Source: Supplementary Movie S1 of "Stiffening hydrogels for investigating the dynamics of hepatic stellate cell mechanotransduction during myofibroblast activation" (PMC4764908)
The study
The authors grow primary hepatic stellate cells, isolated from Sprague-Dawley rat livers, on thin films of methacrylated hyaluronic acid hydrogel carrying an RGD adhesion peptide. The gel starts soft (about 1.75 kPa, like healthy liver) and can be stiffened under the living cells (to about 33 kPa, like fibrotic liver) with blue light and the photoinitiator LAP.

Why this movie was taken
To follow individual living cells after the gel beneath them is stiffened. It is a single greyscale panel that looks like phase contrast, with no fluorescent marker. Images were taken every 15 min for 24 h, which matches the 97 frames. The movie has no detailed caption; from where the text cites it, it is taken to show a soft gel stiffened in situ, probably on day 4 of culture as in the matching figure. No clock or scale bar is visible in the frames supplied.

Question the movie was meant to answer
What, if anything, happens to the shape and area of the cells in the day after stiffening, and when?

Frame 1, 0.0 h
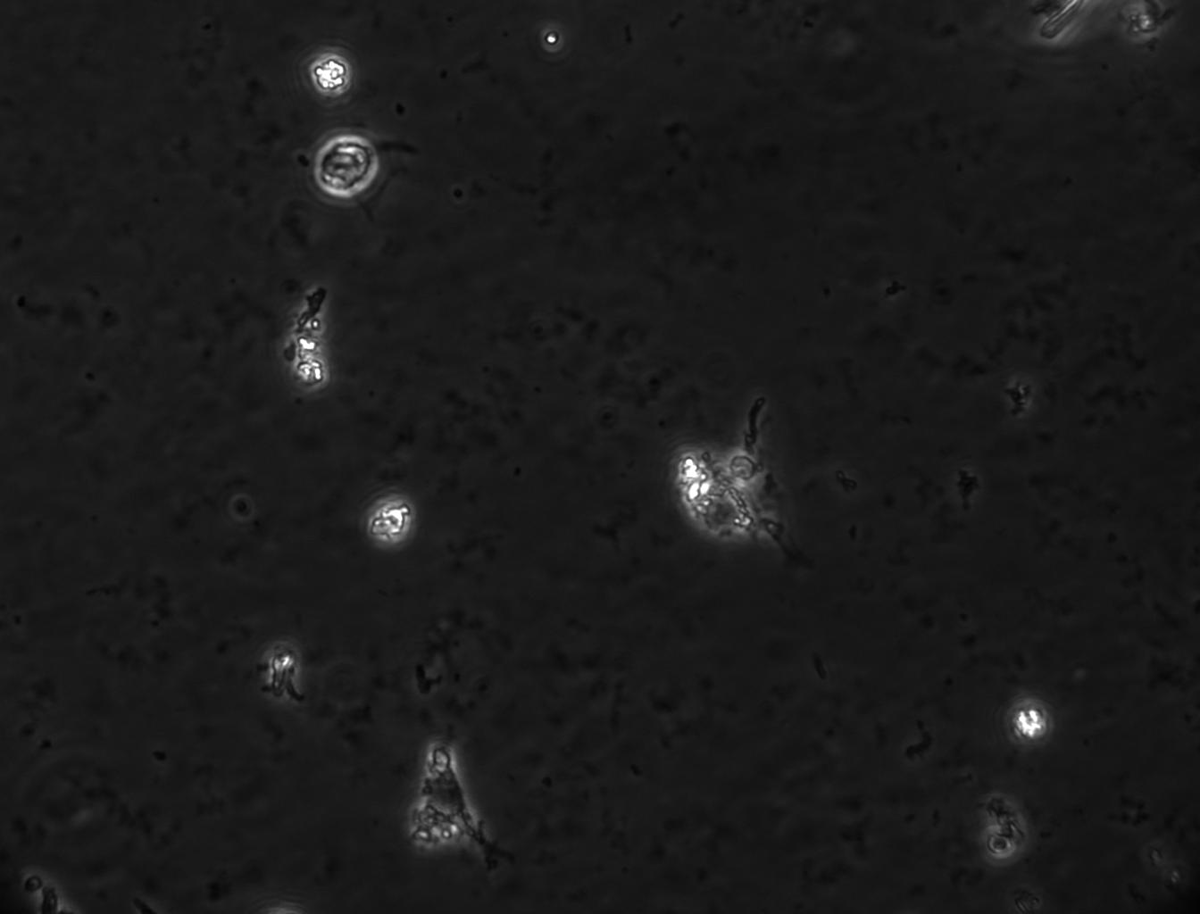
Hepatic stellate cells are the liver's vitamin A-storing pericytes, and they become contractile, matrix-depositing myofibroblasts in fibrosis. Here they presumably hold the gel through integrins bound to its RGD peptide and test it by pulling with actomyosin. In other work, a soft matrix yields to that pull, so adhesions stay small; human stellate cells stay round on a 1 kPa gel but become elongated, protrusive and rich in α-smooth muscle actin on a 32 kPa gel [PMC8648844]. A stiff matrix is thought to resist the pull, which lets focal adhesions and stress fibres mature and moves YAP/TAZ into the nucleus. Stiffening the gel under attached cells asks whether that mechanical change alone makes them spread, and how quickly.

At the start of the record the cells presumably still carry much of the shape they took on soft gel. Most are small, rounded and thick enough to be strongly refractile, and several are packed with bright granules, probably the retinoid-containing lipid droplets of quiescent cells, although some of these compact bodies could be dying cells or fragments. The large round cell has slender processes beside it, probably its own, which would mean it is already anchored. Two others are partly spread: a triangular cell with a thin, branched process from one corner of its broad base, and a granular central body, perhaps more than one cell, with thin extensions. The population is therefore uneven before any response can be judged.

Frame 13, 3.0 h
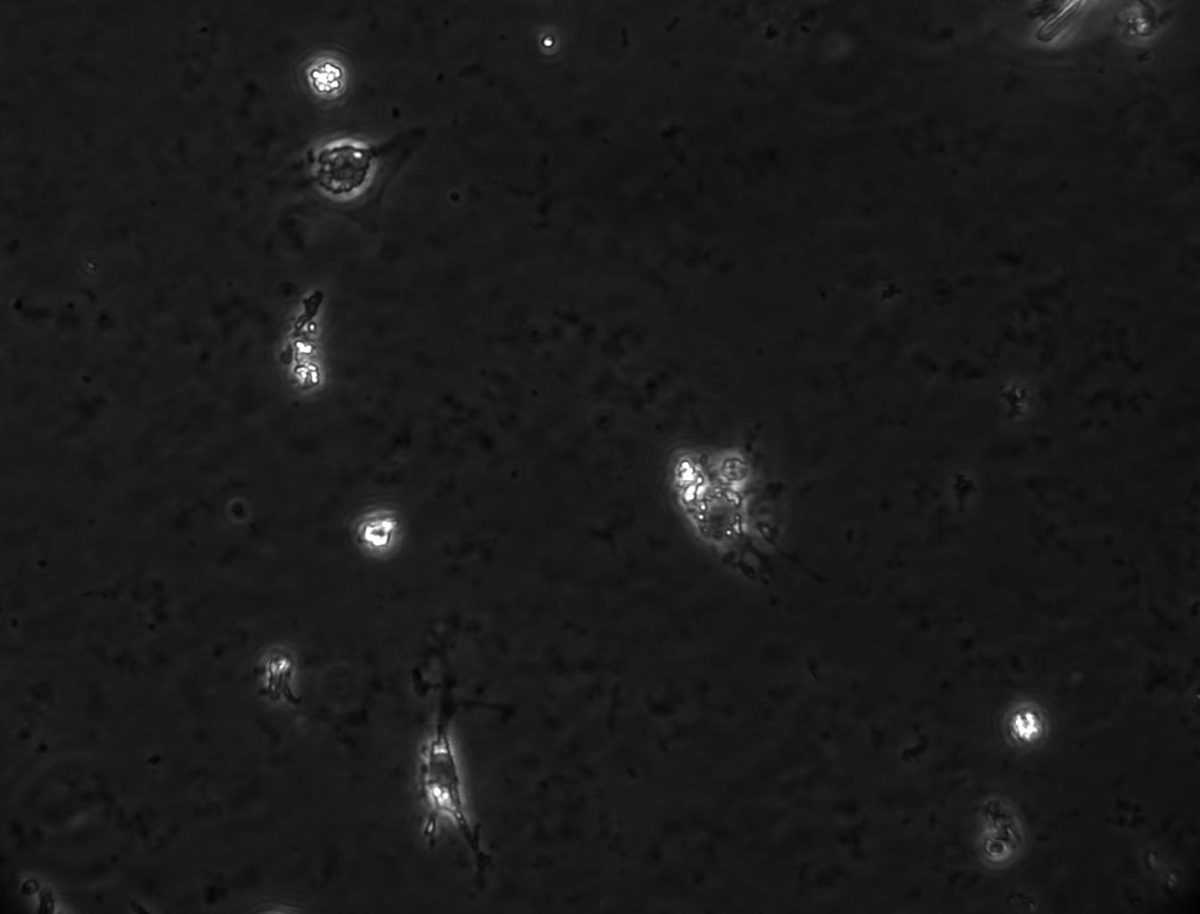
A few anchored cells respond by sending out processes and redistributing their bodies, while most stay compact, so the early change is one of shape more than large gain in area. The triangular cell extends a thin process from its narrow end within the first half hour. By 3 h it reaches out through long, branched arms while its broad base has drawn in, leaving a narrow, more refractile spindle. Probably actin polymerisation drives the new arms, and myosin pulling between adhesions gathers the body.

The large round cell starts to flatten straight away. Its strongly refractile area falls to less than half between 0 and 3 h, its first process lengthens and widens, a thin sheet forms beside that process by about 2 h, and fine strands emerge from its opposite side by 2.5 to 3 h. This supports the earlier guess that the process is its own. The central body loses its stout upper process within the first 15 min, leaving beads, then extends along its lower edge, so it is exchanging protrusions without clear net spreading.

The small granular bodies barely change. One shifts by about a third of its width between 1 and 2 h but extends nothing, so it may be rocking on weak attachments; the others may also be weakly attached or dying. Without an unstiffened control here, ordinary motility could explain these movements.

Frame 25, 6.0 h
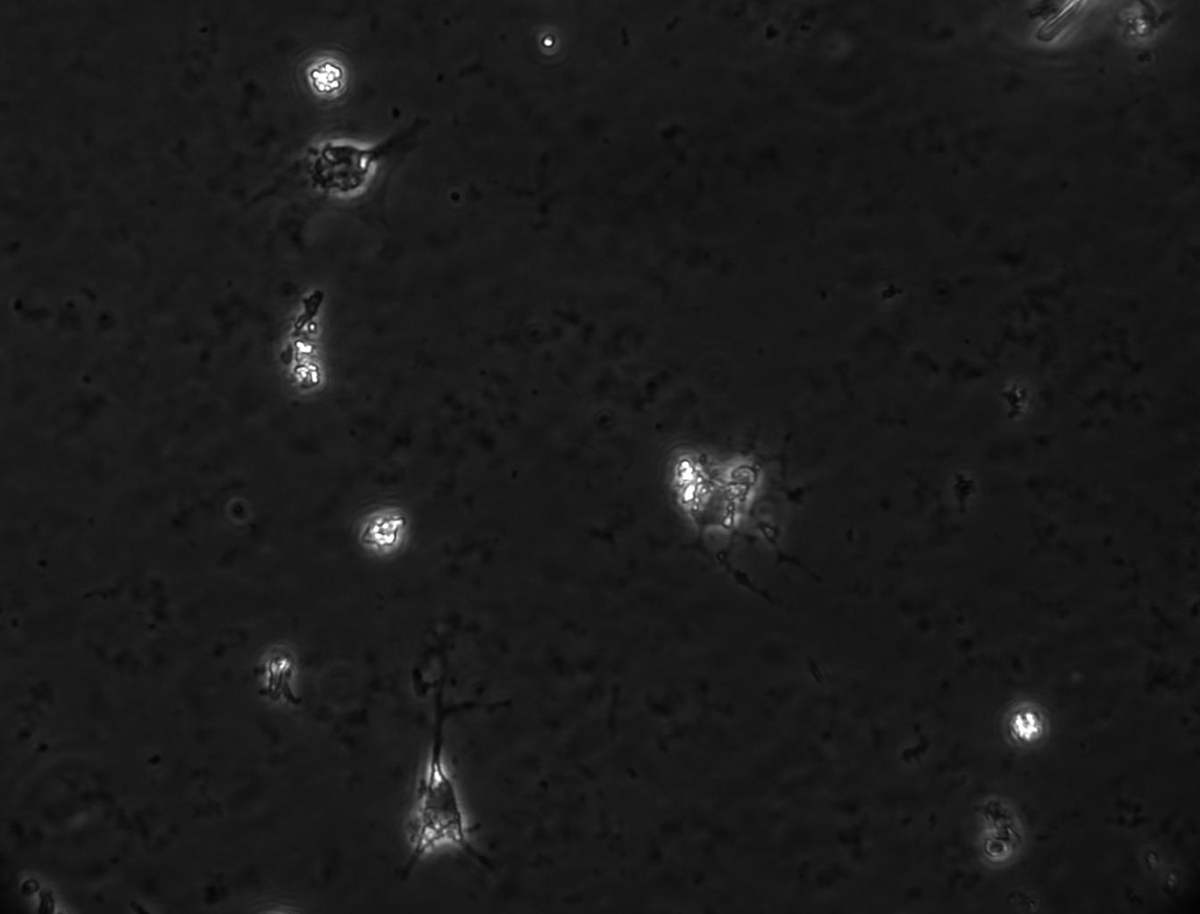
The anchored cells keep remodelling with only modest change in spread area. The spindle-shaped cell holds its elongated form until about 5 h, then within an hour shifts its body away from the branched arms and broadens its far end over two short processes. The leading arm thins into a straight, taut-looking stalk while its branches stay in place, so their adhesions probably hold against myosin pull. The earlier narrowing was therefore reversible, not a step toward a fixed shape.

The large round cell, already much less domed, becomes anchored on two opposite sides: a long, thin process reaches out opposite the first one by 4 h and persists. Between about 5 and 6 h the remaining bright rim opens on that new side and the outline becomes irregular, stronger evidence that the cell is flattening between its processes. The central body draws in its lower margin, leaving longer, thinner, beaded threads, which could be retraction fibres as much as new growth.

One compact granular cell looks more angular from about 4 h, but it changes between two frames, sends out no process and does not enlarge. That fits a loosely held body turning over better than a cell crawling. The other compact cells remain unchanged. The response, if it is one, is still uneven.

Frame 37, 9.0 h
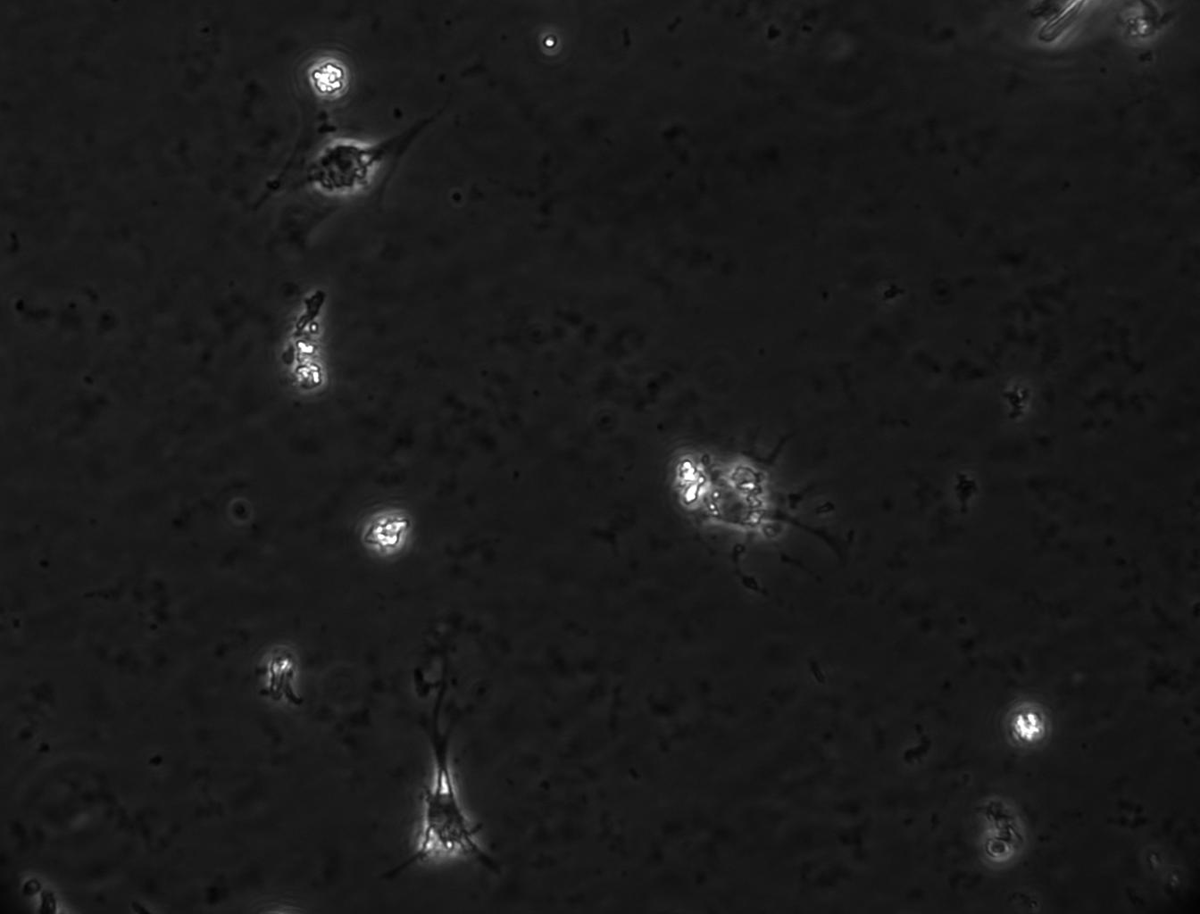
The large round cell now gives the clearest spreading so far: it builds a thin, many-armed skirt around a body that stays thick and granular. A second process toward the lower left sharpens by about 8 h, the opposite one lengthens, and by 9 h faint sheets and a fine strand toward the neighbouring round cell widen its footprint. Probably actin-driven protrusion is being secured by new adhesions.

The spindle-shaped cell trades anchors. Its side branch swings toward the main arm around 7.5 h and is gone by 8.5 h, so that adhesion did not hold as I suggested. The arm then bends, probably as tension shifts, while the rear processes lengthen.

In the central body, only one half remodels. It leaves beaded remnants behind, supporting retraction, and by 9 h sends a long process outward. The bright granular half stays still, which favours two cells. Compact cells hardly change, so spreading remains confined to already anchored cells.

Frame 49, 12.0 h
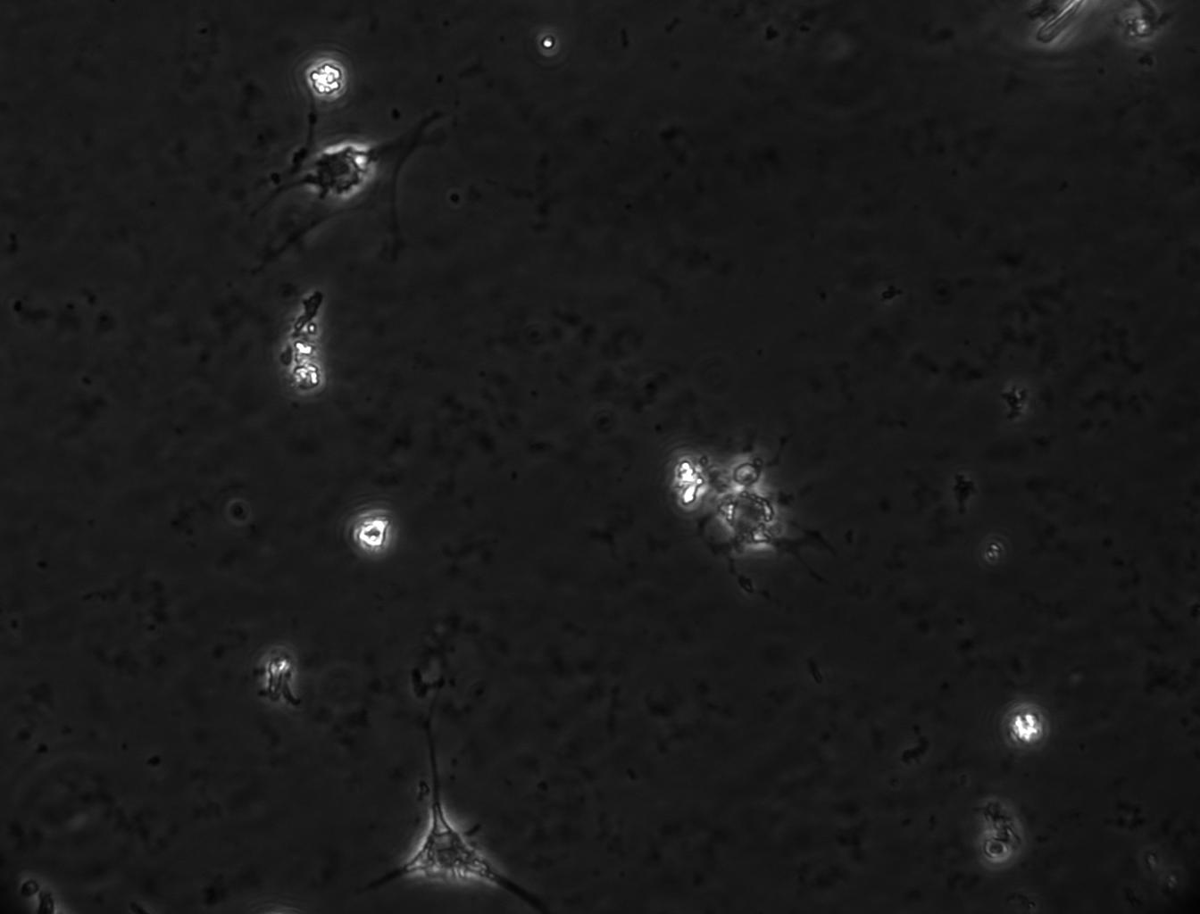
The two best-anchored cells now spread into several-pointed shapes, the strongest sign so far of real area gain. The spindle-shaped cell broadens its rear from about 9.5 h and by 10.5 h has driven two long processes apart. By 12 h its body is flatter and less refractile, stretched between three anchors with the old leading arm drawn to a thread. Its inward-curving edges suggest actomyosin tension held by adhesions at the tips, which stiff gel would resist better, though no marker shows this.

The large round cell extends its skirt into distinct arms, including a new downward one by 10.5 h and a sharper strand toward its round neighbour, while its granular centre stays thick.

In the central cluster, the mobile half turns its long outward process into a broad, branched foot by about 10.5 h, then gathers into a rounded mass away from its still partner while that foot thins. A small rounded body it had overlapped now stands apart beside the partner, so the cluster may hold three cells or a fragment. That extension brought no lasting spread. One compact granular cell switches by 11 h from its angular view to a rounder one as it shifts; it had shown a rounder view briefly at 8 h and returned, so it is probably rocking on loose attachments, and this does not show that it is alive. The other compact cells barely change.

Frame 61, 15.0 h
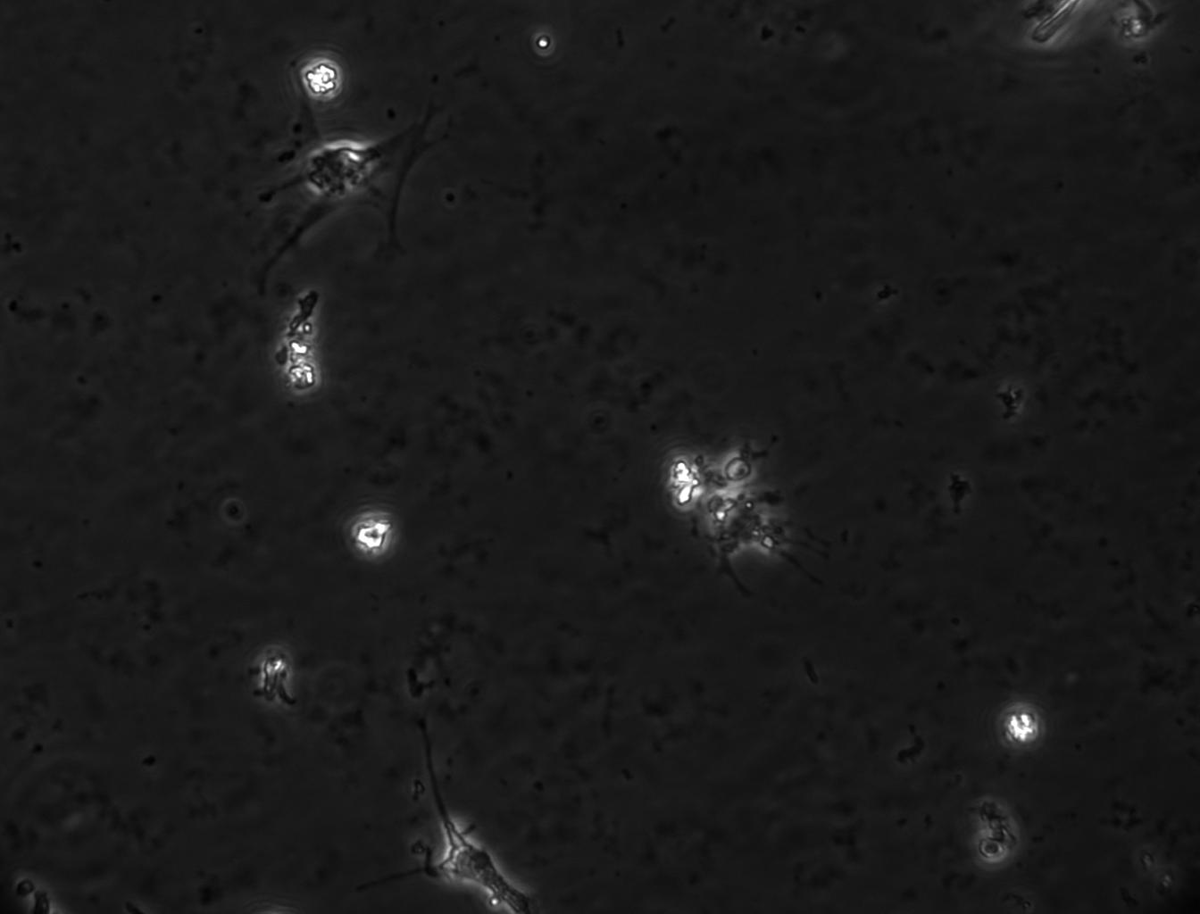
The spindle-shaped cell gives up its three-pointed spread, so the area gain I saw at 12 h was not lasting in that cell. From about 13 h its body flows into one rear process, and by 15 h it is an elongated, more refractile spindle. The opposite process is left as a thread, and the old leading arm tilts and pulls slightly away from the remnants at its tip. Probably one anchor dominates and myosin draws the body toward it, as in migration. The cell partly leaves the field, so its full area cannot be judged.

The large round cell instead keeps and consolidates its footprint. Its lower-left arm thickens and lengthens by about 13 h, the arm opposite forks more clearly, and its body outline smooths, consistent with further flattening under stable adhesions.

In the central pair, the mobile half shifts away from its still partner by 13 h, then loosens into an irregular body with fine processes by 15 h. Compact cells hardly change. Sustained spreading is therefore clear in only one cell.

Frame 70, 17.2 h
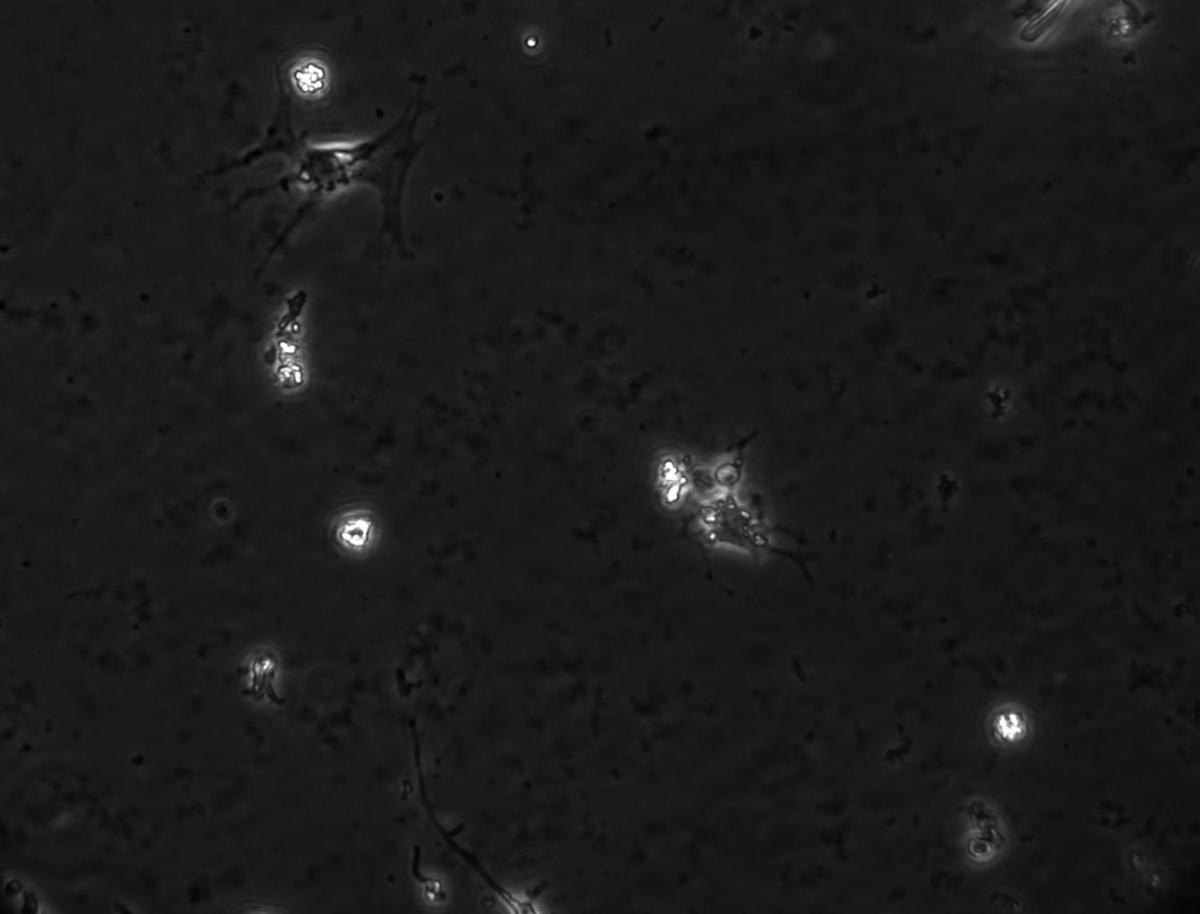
The large, formerly round cell keeps widening its reach, now by filling in between its arms. Its forked arm broadens by about 16 h into a thin sheet with an inward-curving edge, probably as lamellipodial actin fills the gap between adhered tips. On the opposite side it sends out longer processes, and the strand toward its round neighbour thickens. The upper margin of its body straightens into a refractile line between arms, suggesting actomyosin tension held by firm anchors. Its granular centre slims a little but stays refractile, so the spread may draw partly on the thick body without having flattened it.

The spindle-shaped cell carries its body almost out of the field, supporting migration. Its old leading arm stretches into a long thread that still holds at its far end, just short of the old remnants, while the opposite process disappears, leaving a small refractile remnant that may be a severed piece.

In the central pair, the mobile half exchanges one long process for another: it draws one in by about 17 h, leaving beads, over a curved, taut lower edge, while a stout, forked process builds on its far side. Compact cells still do not respond.

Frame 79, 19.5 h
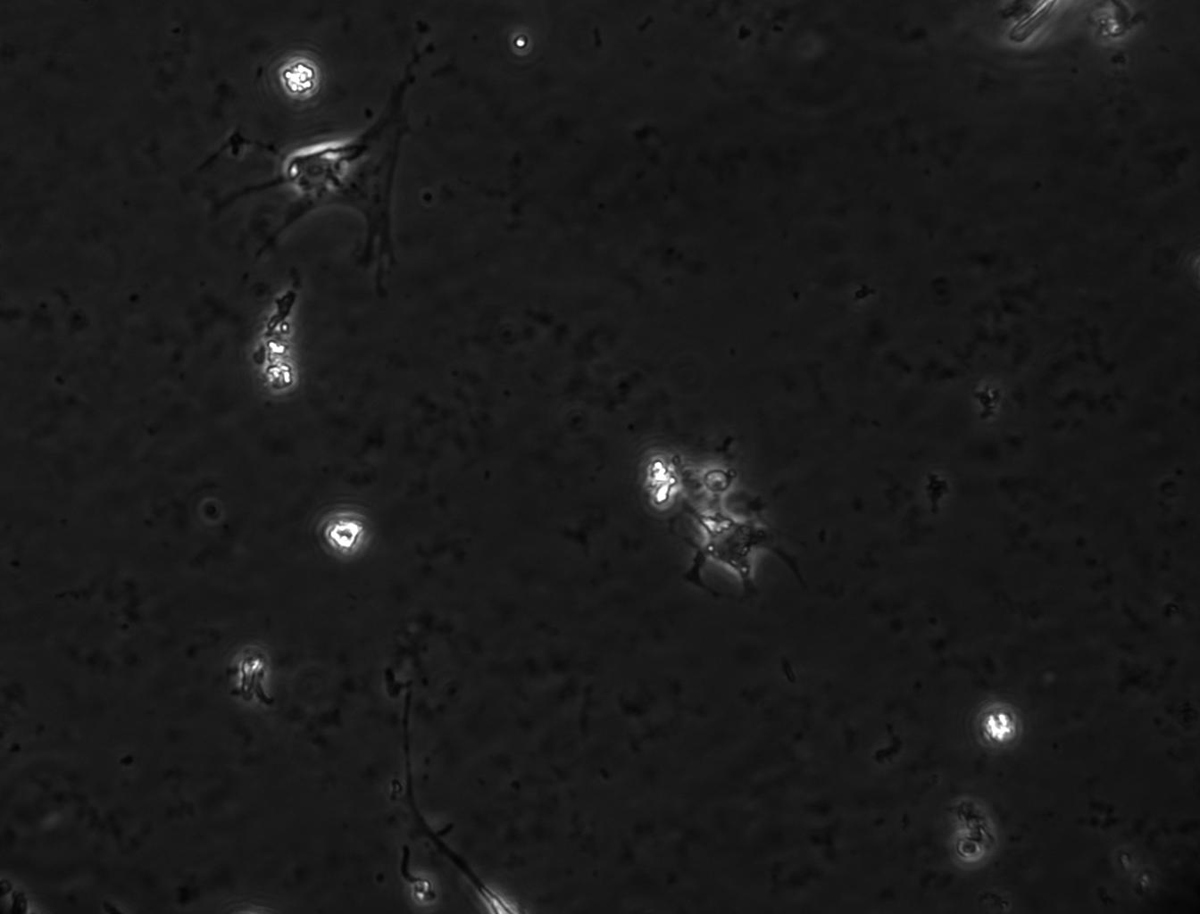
The large, formerly round cell now redistributes its spread area. Its sheet-like side lengthens at both ends: the downward arm extends from about 17.5 h and ends as two prongs, while the upper arm also reaches farther. Meanwhile the strand toward the round neighbour thins from about 18.5 h and is gone by 19.5 h, leaving a bead beside that cell. The adjoining process gathers into a dark mass that stays stuck to the gel, tied to the body only by a thin, beaded link, while the next process over lengthens. The refractile upper margin bends around the slackened side, suggesting that contractile tension has shifted to the remaining anchors. The cell is probably polarising, so its earlier steady area gain may be levelling off.

In the central pair, the mobile half plants short processes below from about 18.5 h, with inward-curving edges between them, and its body looks flatter by 19.5 h, a modest respreading that may not last.

The spindle-shaped cell stops leaving the field: the visible part of its body holds its place near the edge. The far end of its thread grows forward again and reaches the old remnants by about 19.25 h, so this long arm can still protrude and is not only a passive tether. Most compact cells remain unchanged.

